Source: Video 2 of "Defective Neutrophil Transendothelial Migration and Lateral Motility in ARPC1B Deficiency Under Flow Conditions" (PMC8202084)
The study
The authors compare neutrophils from healthy donors with neutrophils from a patient lacking ARPC1B, a subunit of the ARP2/3 complex that nucleates branched actin filaments. They follow adhesion, passage through endothelium and movement in matrix.

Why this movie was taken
It films neutrophils in a collagen-I gel without endothelium. Control and patient cells, labelled with different fluorescent dyes (green = control; red = patient), are mixed in bovine collagen-I (4 mg/mL), flattened to about 10 µm thick. The chemoattractant C5a (10 nM) is in both gel and medium, so no gradient was set up. Single field, 10x objective, one image every 5 s for about 50 min; the printed clock (h:mm:ss) reads 0:00:30 in the first usable frame and 0:49:12 in the last. The first frame is a greyscale view without colour labels; the last shows fluorescence with computer-generated track lines, coloured by time (heat bar). The lines are not cell structures. Scale bar 100 µm.

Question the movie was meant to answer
How do control and ARPC1B-deficient neutrophils behave in a 3D collagen matrix with C5a, and do they differ?

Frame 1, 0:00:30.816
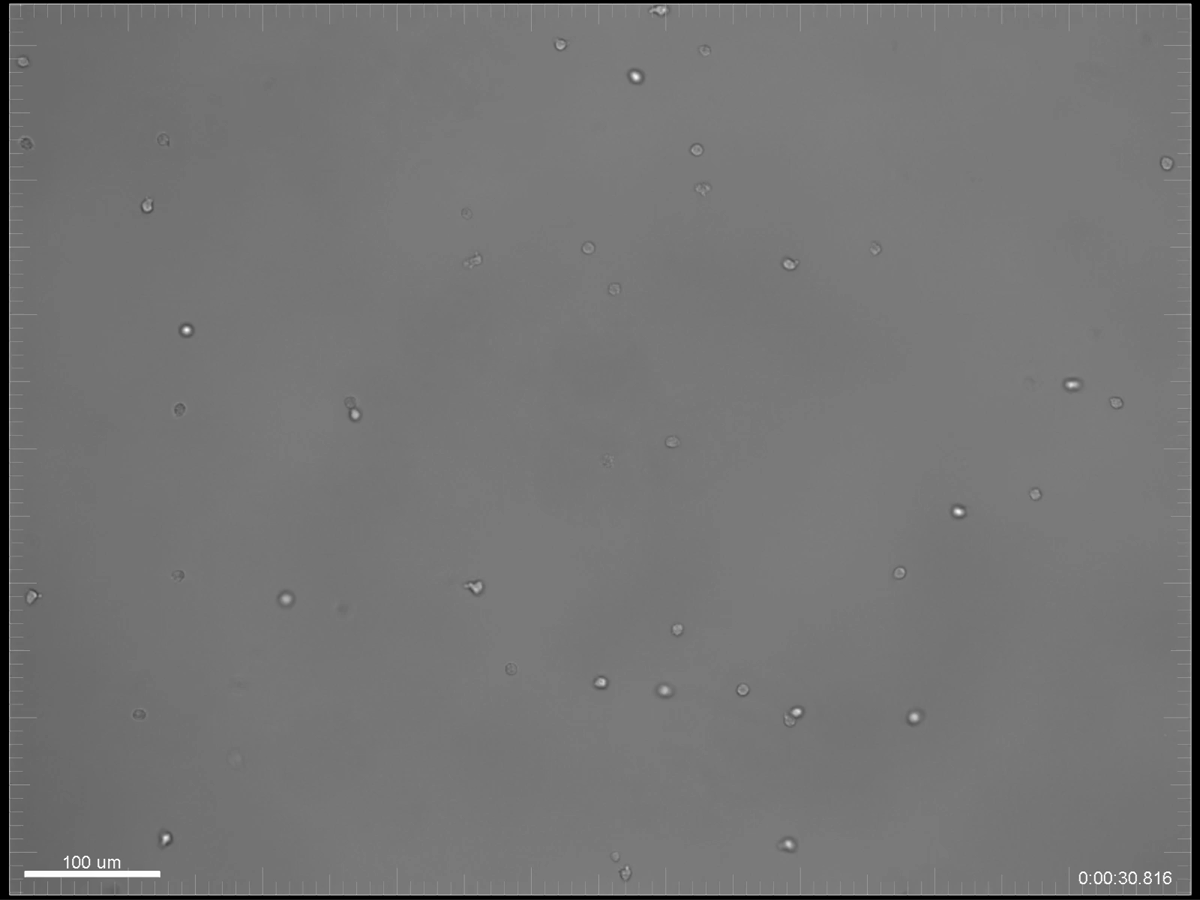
Human neutrophils from a healthy donor and an ARPC1B-deficient patient share one thin collagen-I gel, so both meet the same fibres and the same C5a. Neutrophils normally sense C5a through the G-protein-coupled receptor C5aR1. Signalling through PI3K and Rac then drives ARP2/3 to build branched actin that pushes out a broad front, while RhoA and myosin II contract the rear and help squeeze the stiff nucleus through pores. In other leukocytes in 3D matrix, confinement lets cells move with little integrin adhesion, so losing ARP2/3 might impair migration less here than on a flat surface, or mainly alter shape and steering. Because no C5a gradient was set up, the test is of chemokinesis: whether cells polarise, how fast they crawl and how often they turn.

At this point most cells are compact and round, roughly 10 µm across and scattered singly, with a few close pairs. A few are slightly elongated or irregular, and one left of centre has a small projection, so some may already be polarising. Differences in brightness probably reflect focal height and rounding as much as cell state. Without the dye labels the genotypes cannot be told apart, and a single frame says nothing yet about movement.

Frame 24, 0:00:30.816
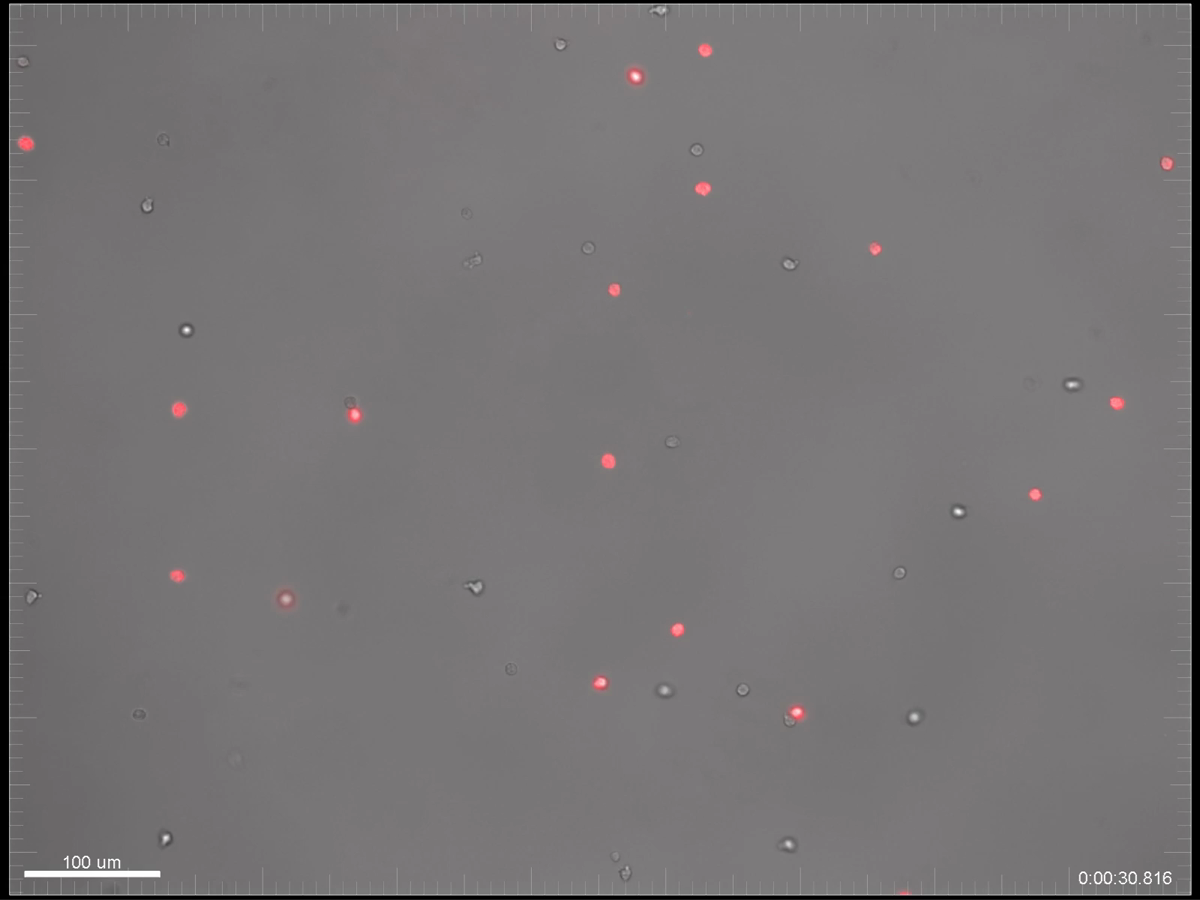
No time has passed on the clock and no cell has moved. What is new is identity: the dye marking ARPC1B-deficient cells now picks out about 18 neutrophils, roughly two fifths of those visible, spread among the undyed ones. The undyed cells are probably mostly controls, although their own dye is not displayed yet.

The patient cells are mostly compact and round or slightly oval; only one has a clearly irregular, knobbly outline. The cells with distinct projections, including the one left of centre noted earlier, lack the patient dye. This would fit controls already building branched-actin protrusions in response to C5a while patient cells form fewer or start later. In blood cells ARPC1B is the main ARPC1 isoform (PMC5382316), and ARPC1A may replace it only partly. The hint is weak, since many undyed cells are round too and dye glow can hide thin protrusions. Two close pairs each combine a dyed and an undyed cell, which could be chance. Roundness now does not show that patient cells cannot migrate.

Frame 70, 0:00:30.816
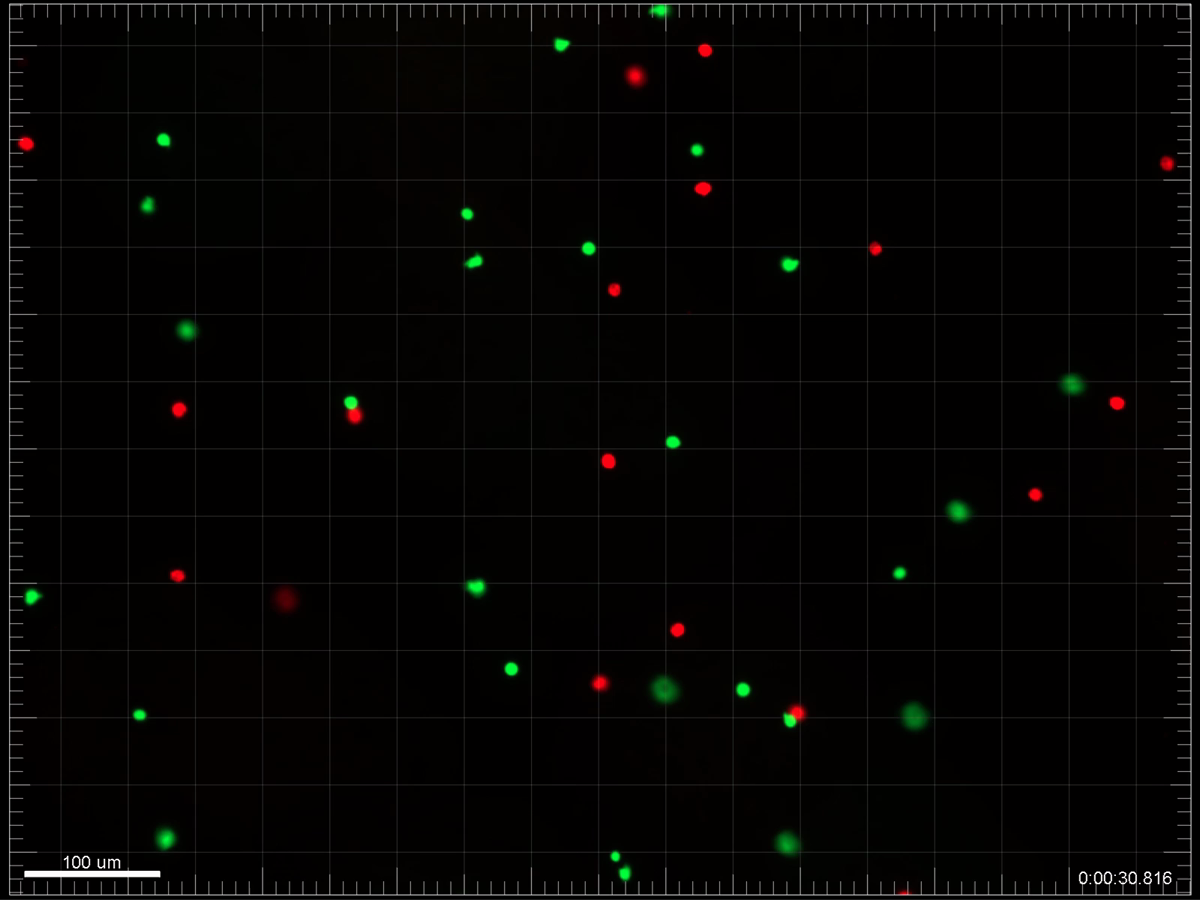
The cells have still had no time to move, but both genotypes can now be identified. The control dye labels nearly all the neutrophils that lacked the patient dye, confirming that they are healthy-donor cells; one cell near the upper left edge shows no clear label. Controls outnumber patient cells by roughly 27 to 18. The two populations are well intermixed, so local differences in collagen or C5a should affect both.

About six or seven controls have lobed or pointed outlines, including the one left of centre, whereas the patient cells' dye stays round or slightly oval, even in the one whose outline looked knobbly in transmitted light. This strengthens the hint that some controls already extend actin-driven protrusions, probably needing ARP2/3, though most controls are round too. Dye in the cell body may miss thin protrusions, and blurred cells probably lie out of focus, so their size and dimness say little about their state. Both close pairs are control–patient contacts, still possibly chance.

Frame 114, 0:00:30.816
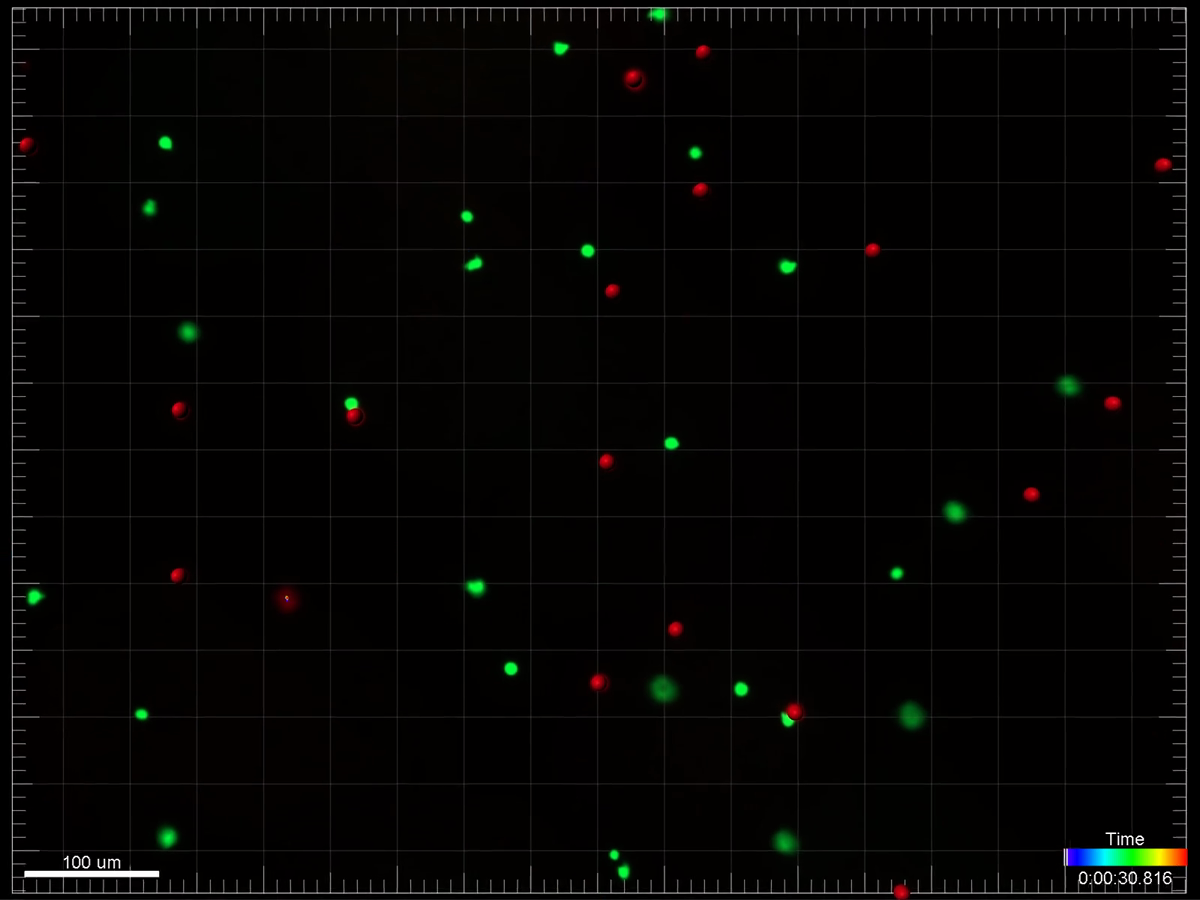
The neutrophils have done nothing new: the clock has not advanced, and patient and control cells keep the same positions relative to one another, including both control–patient contacts. The slight common shift is a change of view, not migration.

The patient cells now appear as smooth, shaded balls because computer-generated spheres, apparently tracking markers, have been placed over them; the controls still show their own dye. From here the patient cells' round outline cannot be taken as evidence that they lack protrusions, so the shape comparison rests on the earlier dye images, where controls were more often lobed. The markers can report how far and how straight each patient cell body travels, which bears on whether ARPC1B-deficient cells can turn C5a signalling into net movement through collagen. They cannot show whether a cell advances by a branched-actin front, by blebs or by rear contraction.

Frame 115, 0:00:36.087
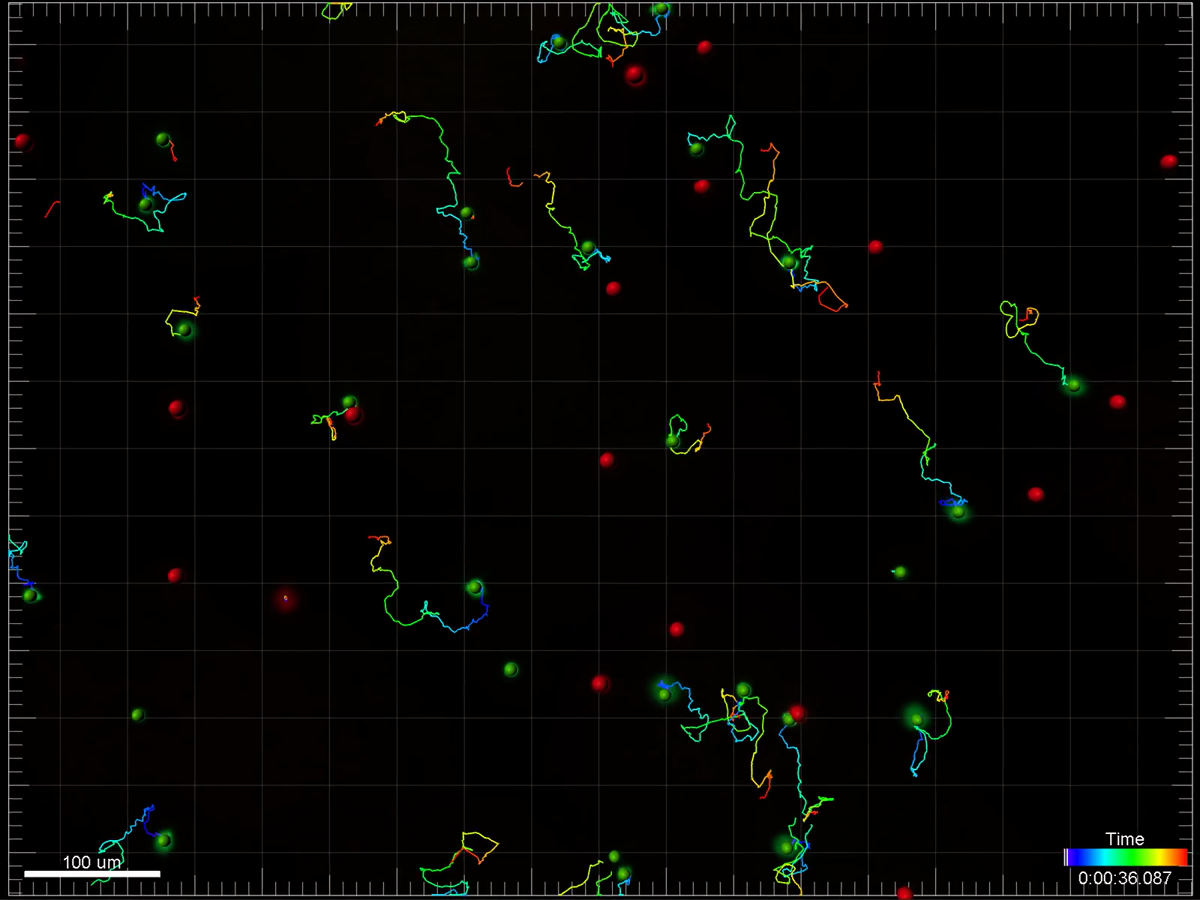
Over these five seconds, neither population visibly changes position beyond a slight shift of view. The new lines are paths computed over the whole recording, so they preview later movement. Most controls will crawl through the collagen, some ending over 100 µm from their start, roughly 2–3 µm/min net. They wander, loop and turn, and although several long paths run roughly parallel, others head elsewhere. That fits chemokinesis in uniform C5a, with polarity repeatedly rebuilt and collagen pores or fibre alignment probably steering locally.

Controls are not uniform: some set off early, others show only mid- or late-time colours beside their starting point, suggesting delayed polarisation, and a few that began compact and round barely leave it. Starting roundness is therefore a poor predictor, since other round controls travel.

No paths are displayed from patient cells. They may be immobile, or their tracks may not be shown yet; later positions must decide. Controls now carry markers too, so these no longer report their shape.

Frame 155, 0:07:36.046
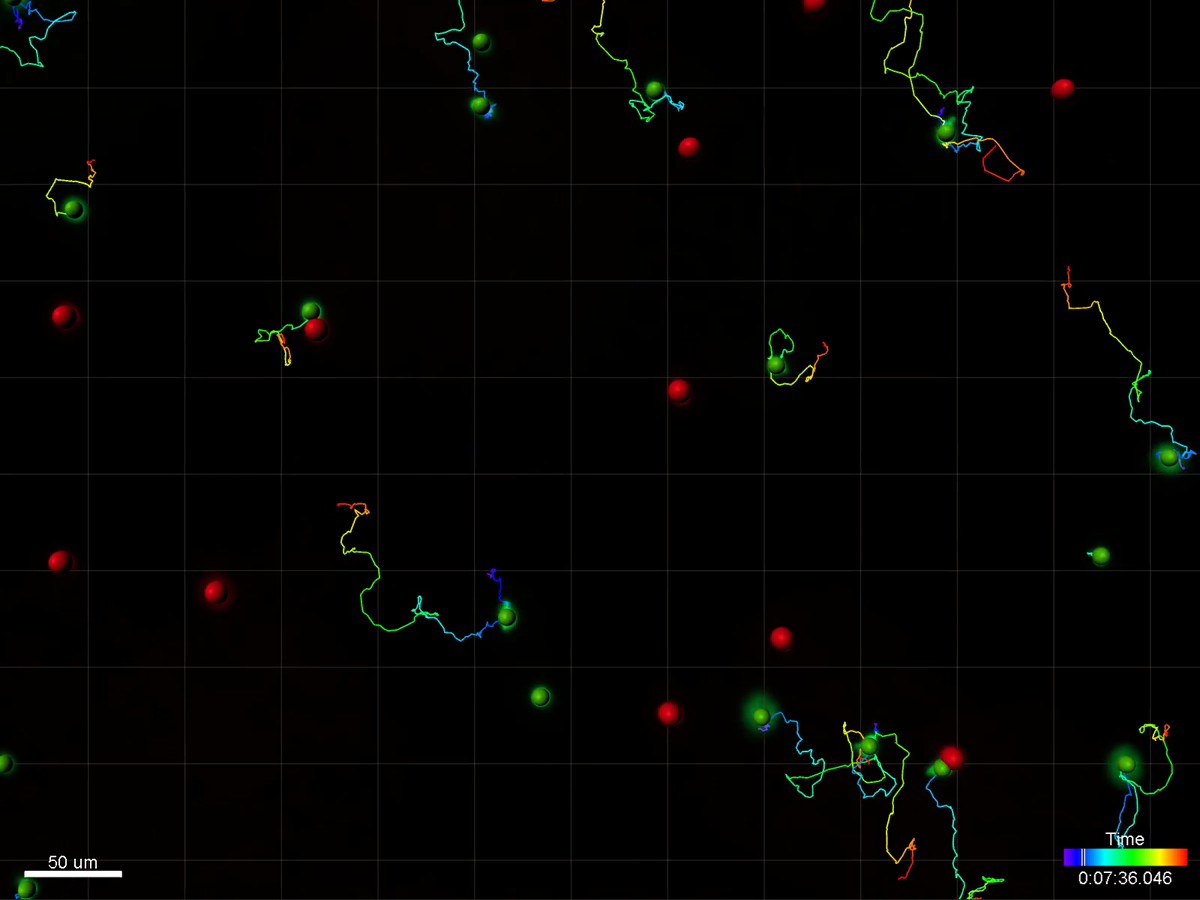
A minority of healthy-donor neutrophils, about nine of some twenty-five, have begun crawling, while the ARPC1B-deficient cells stay put. Judged against the grid (the view is zooming in), the control at the start of the U-shaped path stays near its origin for about three minutes, then travels roughly 20 µm. One near the upper left covers about 17 µm and several others about 10–12 µm. One near the right edge advances more than 10 µm, then slips back, keeping about 8 µm. Most controls are still almost stationary, including some with long paths ahead, so the lag before polarised movement varies from cell to cell. C5a probably has to break front–rear symmetry before the cell commits to a direction, and early polarity seems unstable.

All ten patient cells fully in view remain within about 2–3 µm of where they began. This supports immobility over lack of displayed tracks, for this interval only. Lost branched-actin protrusion could explain it, but slow activation or poor viability is not excluded. Both control–patient contacts persist.

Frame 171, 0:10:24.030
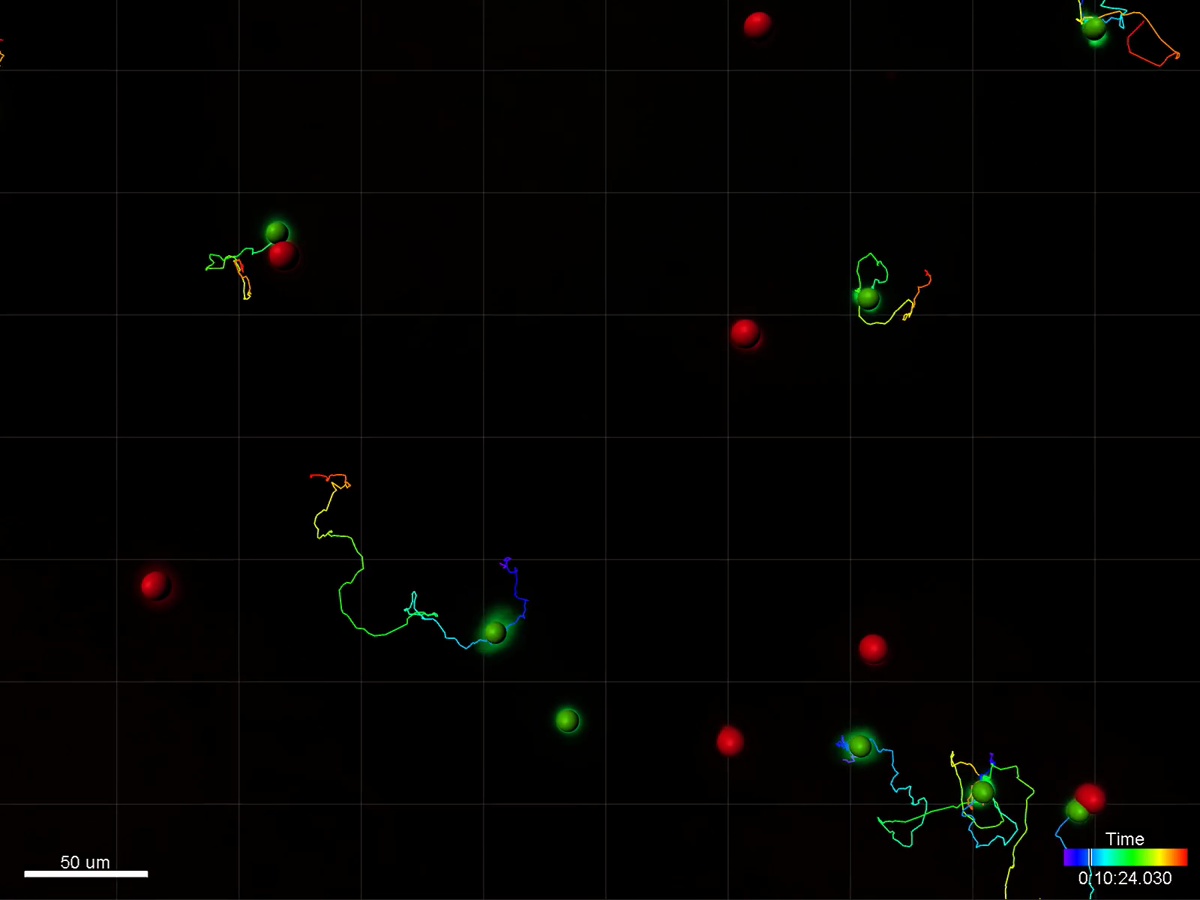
Healthy-donor neutrophils keep moving in short, uneven bursts, while the patient cells still fail to turn C5a into displacement. Measured against the grid, the control on the U-shaped path advances about 13 µm in under three minutes, most of it before the nine-minute mark and more slowly afterwards. The upper-right control covers roughly 10 µm, and two near the lower contact pair gain about 4–6 µm. The dye of some movers stretches beyond their markers roughly along their paths, suggesting a polarised body. Bursts and slowing probably reflect an actin front that must be rebuilt as the nucleus meets tight collagen pores.

Several controls, including both in contact with patient cells, remain still, so lack of movement is not unique to ARPC1B deficiency at this stage. However, all seven patient cells still in view shift no more than about 1–2 µm, within tracking error, and none has started even a brief excursion. That extends their arrest beyond ten minutes, though delayed activation and poor viability remain possible.

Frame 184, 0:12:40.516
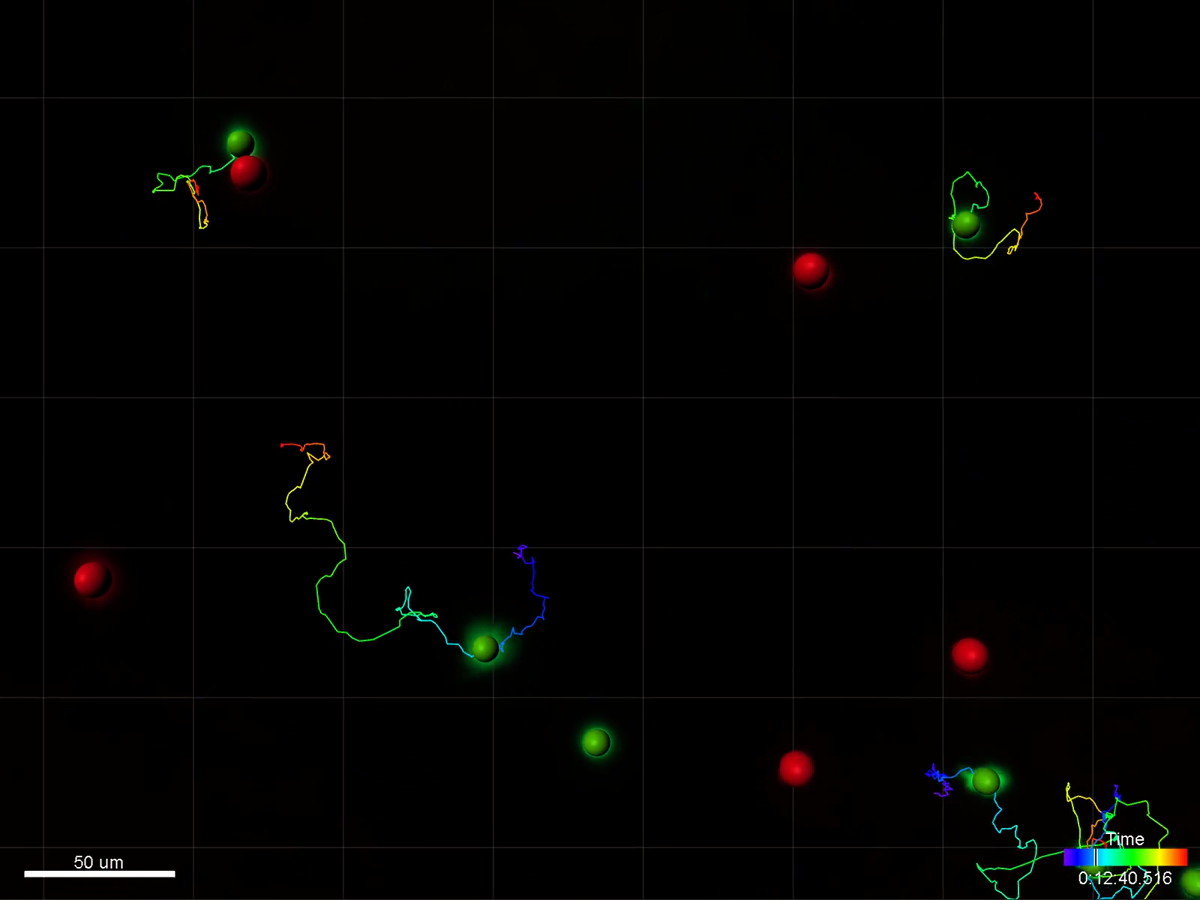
More healthy-donor neutrophils now commit to movement. The control touching the lower patient cell, still until about 11 minutes, pulls away and travels roughly 13 µm. The contact was therefore not a lasting attachment, and its immobility was probably delayed polarisation. The control on the U-shaped path keeps crawling about 8 µm along its bend. Two neighbours of the departing cell also move: the nearer covers about 14 µm, the farther about 10 µm. The dye of the farther one extends beyond its marker along its direction of travel, as expected of a polarised body. With C5a uniform, the different start times probably reflect how long each cell takes to stabilise one Rac/actin front, or to find a passable collagen pore.

Three controls still move no more than 1–2 µm, including the one in the upper contact, so activation remains uneven. All five patient cells in full view stay put, and the lower-contact patient cell does not follow its departing partner before leaving view. In that pair, neighbouring cells shared almost the same matrix, making a local collagen barrier a less likely cause of the patient cell's arrest. An ARP2/3-dependent defect fits, but poor viability is not excluded.

